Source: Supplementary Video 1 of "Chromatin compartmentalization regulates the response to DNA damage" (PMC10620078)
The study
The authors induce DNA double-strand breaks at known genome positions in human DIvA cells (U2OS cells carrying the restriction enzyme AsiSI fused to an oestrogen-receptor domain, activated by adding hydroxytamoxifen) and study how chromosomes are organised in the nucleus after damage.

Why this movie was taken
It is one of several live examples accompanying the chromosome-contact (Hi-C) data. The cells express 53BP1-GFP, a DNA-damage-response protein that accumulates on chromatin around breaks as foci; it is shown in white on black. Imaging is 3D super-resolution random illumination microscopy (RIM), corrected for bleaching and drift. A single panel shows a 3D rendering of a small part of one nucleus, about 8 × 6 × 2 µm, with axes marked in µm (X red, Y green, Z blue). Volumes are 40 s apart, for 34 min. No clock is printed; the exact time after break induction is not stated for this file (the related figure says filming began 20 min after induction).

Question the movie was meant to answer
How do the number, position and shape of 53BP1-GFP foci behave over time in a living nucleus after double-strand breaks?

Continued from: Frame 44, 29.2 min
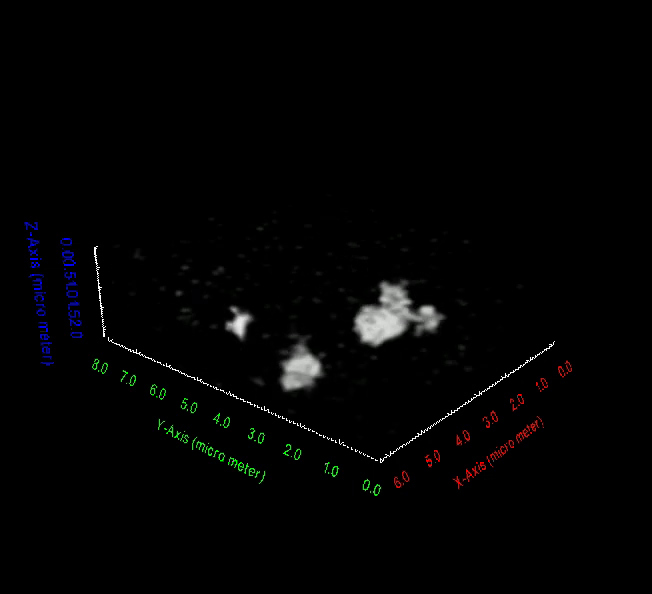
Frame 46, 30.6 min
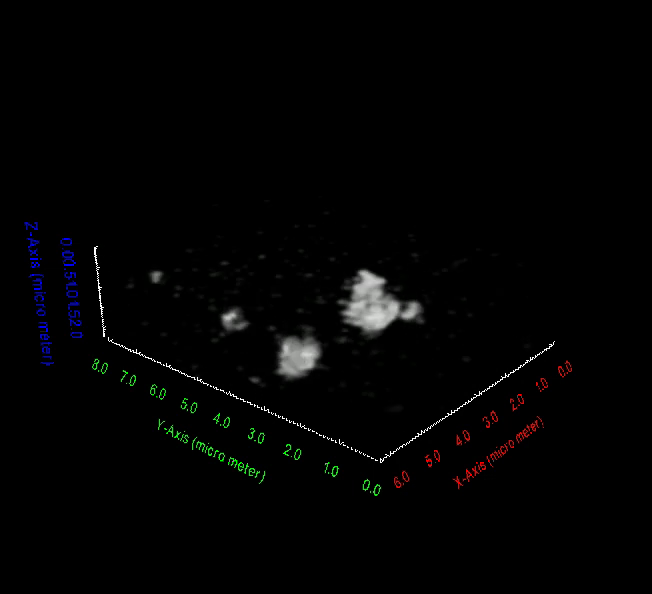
The older fused 53BP1 body draws its side lobe back into itself, while its link to the newest focus breaks again. The lobe that stood out at 29.2 min has become part of one broad mass by 29.9 min, and at 30.6 min that mass is a triangular body roughly 1.4 µm long. After more than sixteen minutes joined, it still fits flexible, linked chromatin subdomains. Its streaked edge could partly be movement during acquisition or noise raised by the bleaching correction.

The bridge is already lost at 29.9 min. By 30.6 min the newest focus, now smaller and rounder, lies against the body across a narrow, dim seam. Repeated contact without blending suggests that proximity alone does not merge domains.

The core–middle body stays in one piece: its seam weakens and two bright lobes surround a dimmer centre, so merger remains possible, though one domain could fold this way. The crescent's trace is no longer distinguishable. The isolated focus shrinks to a dimmer, small ring, through 53BP1 loss or partial exit. A weak focus appears toward the far boundary, possibly the far-corner one returning.

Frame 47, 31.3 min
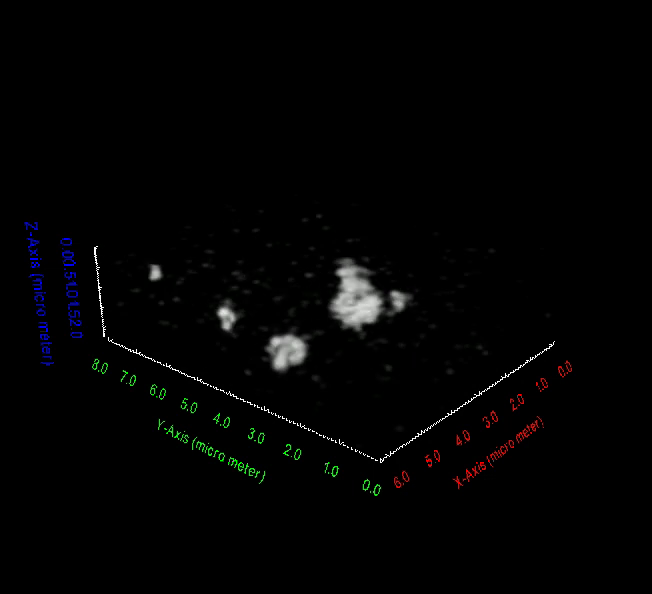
The core-middle 53BP1 body resolves into a curled band just under 1 µm across, folded around a dim cleft, where 40 s earlier it was a block with two bright lobes. The band is continuous over its top and has no clear seam dividing it into the two original domains. Linked chromatin subdomains folding together would look like this, but so would one surviving domain, since the body is no larger than a single domain was before, and a turn could also expose the cleft.

The older fused body stays joined after about seventeen minutes, but its triangular mass becomes a rounded base around a small pit, topped by a narrower, layered extension. The newest focus separates again: the dark seam widens to roughly 0.2–0.3 µm and the focus becomes lobed, so this contact also failed to become fusion.

The fused body shifts by roughly 0.4 µm, the core-middle body slightly less and the isolated focus about half as much, a gradient that suggests nuclear rotation or local chromatin deformation. The isolated focus closes its ring into a brighter, elongated body, and the weak far focus brightens; both could be moving back into the volume or gaining 53BP1.

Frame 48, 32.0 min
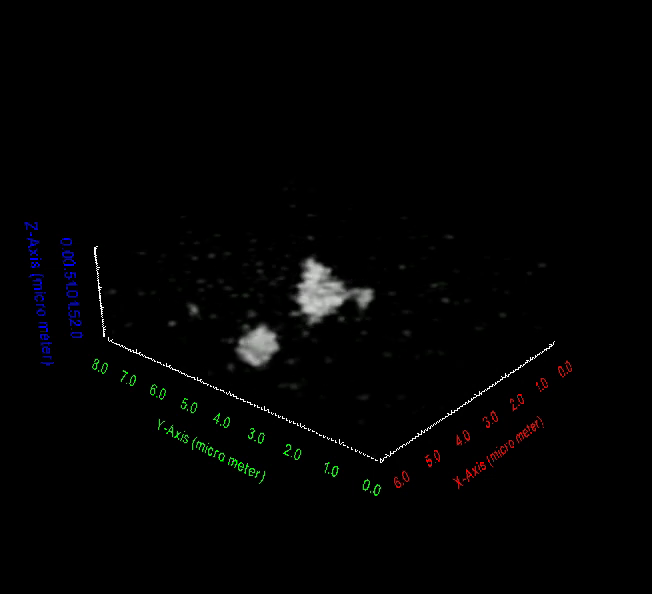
The damaged chromatin moves together again, the fused 53BP1 body by roughly 0.8 µm in projection and the core-middle body by about 0.6 µm. This nearly common shift points mainly to nuclear motion or residual drift. Toward the far corner, the isolated focus collapses to a faint speck and the weak far focus is no longer distinguishable. Their simultaneous loss during the shift favours displacement out of the thin volume, though 53BP1 dissociation is not excluded.

The newest focus is linked to the fused body once more, by a thin bridge across the gap that was open 40 s earlier. A connection reappearing at this place suggests a chromatin tether only intermittently coated or visible, but earlier links broke, so this is not fusion. The fused body, joined for over eighteen minutes, becomes a ragged triangle; movement during acquisition may exaggerate its streaks.

The core-middle body closes its cleft into one compact mass a little under 1 µm across, with a faint groove near one edge. The curled band was therefore a transient fold or view. Its cohesion shows one flexible body, not whether two domains went into it.

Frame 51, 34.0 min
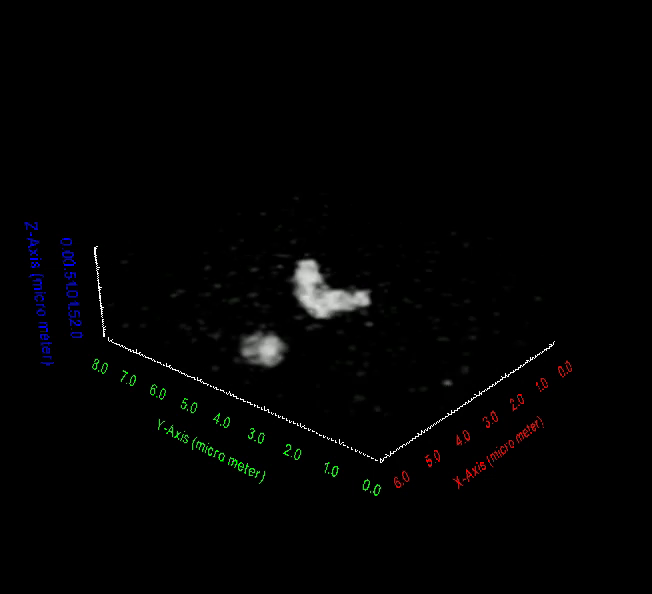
The newest 53BP1 focus now joins the older fused body through a link that holds, making this the best candidate for a second fusion. The thin bridge is a thick arm by 32.6 min, splits around a small dark slit at 33.3 min, and by 34.0 min is a broad, continuous limb of an L-shaped body nearly 2 µm across in projection. It has lasted about two minutes, longer than earlier contacts, but the movie ends before real persistence can be tested. The main mass narrows as the limb thickens while the total projected area stays nearly constant, so chromatin or 53BP1 may be shared between them, though rotation could look similar. The older merger holds for about twenty minutes without rounding.

The core-middle body changes from folded to three-lobed, then shows a bright core beside a dimmer, streaked part. That asymmetry may be two original domains incompletely mixed, or one domain lying unevenly in depth.

The isolated focus brightens briefly, then vanishes. With several foci lost this way, the fall to two major bodies reflects apparent merging plus exit from the volume or 53BP1 loss, not fusion alone.

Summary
Damaged chromatin recruits 53BP1 as a domain-wide platform. From other work, ATM signalling and H2A ubiquitination mark chromatin around each break, and 53BP1 binds the mark and self-associates (PMC7666136), so each focus is a chromatin domain that can reshape and meet others. At 0.0 min one compact domain dominates, with a weak second focus. Three domains are present at 4.8 min and five by 9.5 min, some growing over minutes, which suits progressive loading but also entry into the thin volume. Between 12.2 and 13.6 min the original domain and its neighbour become one elongated body, which stays linked, though deforming, for about twenty minutes. Other contacts reverse: the core and crescent look joined at 18.4 min but are apart by 20.4 min. From 25.2 min one cohesive body stands where the core and middle domains were, but with about half their earlier projected area, so merger cannot be told from loss of one of them from view. After several broken links, the newest focus joins the older body from 32.0 min. Two major bodies remain at 34.0 min.

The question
The movie answers partly. Focus number rises and then falls, but not by fusion alone: the 9.5 and 23.1 min frames show added foci, and 34.0 min shows two major bodies after apparent mergers and several disappearances. Position changes by large shared shifts of roughly 0.6–0.8 µm, especially at 23.8 and 32.0 min, probably nuclear motion or residual drift, plus smaller relative movements that bring domains together or apart. Shape changes within 40 s, from compact to lobed, ring-like or L-shaped. The merger at 12.2–13.6 min, with little loss of combined area and later persistence, is the best evidence for fusion. Projection, the 2 µm depth and one small region prevent reliable counts, rates or generalisation; bleaching correction with rising background speckle makes late brightness and fine texture a poor measure of 53BP1; and there is no undamaged control.

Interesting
First, the older merged body never settles into a sphere; it bends, grows necks and is L-shaped at 34.0 min. Other work describes droplet-like behaviour with frequent fusion, but also irregular, shape-changing 53BP1 foci with internal subcompartments (PMC12461648). Linked chromatin may restrain assemblies that would otherwise round like droplets. The irregularity is clear, the mechanism uncertain. Labelling chromatin near AsiSI sites alongside 53BP1, with photobleaching recovery and 53BP1 oligomerisation mutants, could test it.

Second, links between the newest focus and this body appear and break repeatedly (17.0 and 29.2 min) before the link that starts at 32.0 min broadens. A lasting chromatin tether, intermittently coated with 53BP1, could guide reunion; confidence is low, since depth changes could mimic it. Faster, deeper imaging with labelled DNA could tell.

Third, neighbouring domains shift by different amounts, most clearly at 25.2 min, when the fused body moves about 0.8 µm and the core-middle body about 0.2 µm, and also at 19.0 min. I am fairly sure that uniform drift is insufficient; nuclear rotation or local chromatin deformation could contribute. Actin and microtubule forces have both been implicated in bringing breaks together (PMC10104780). Whole-nucleus imaging with lamina and undamaged-locus markers, with actin or microtubule inhibition, would separate these.

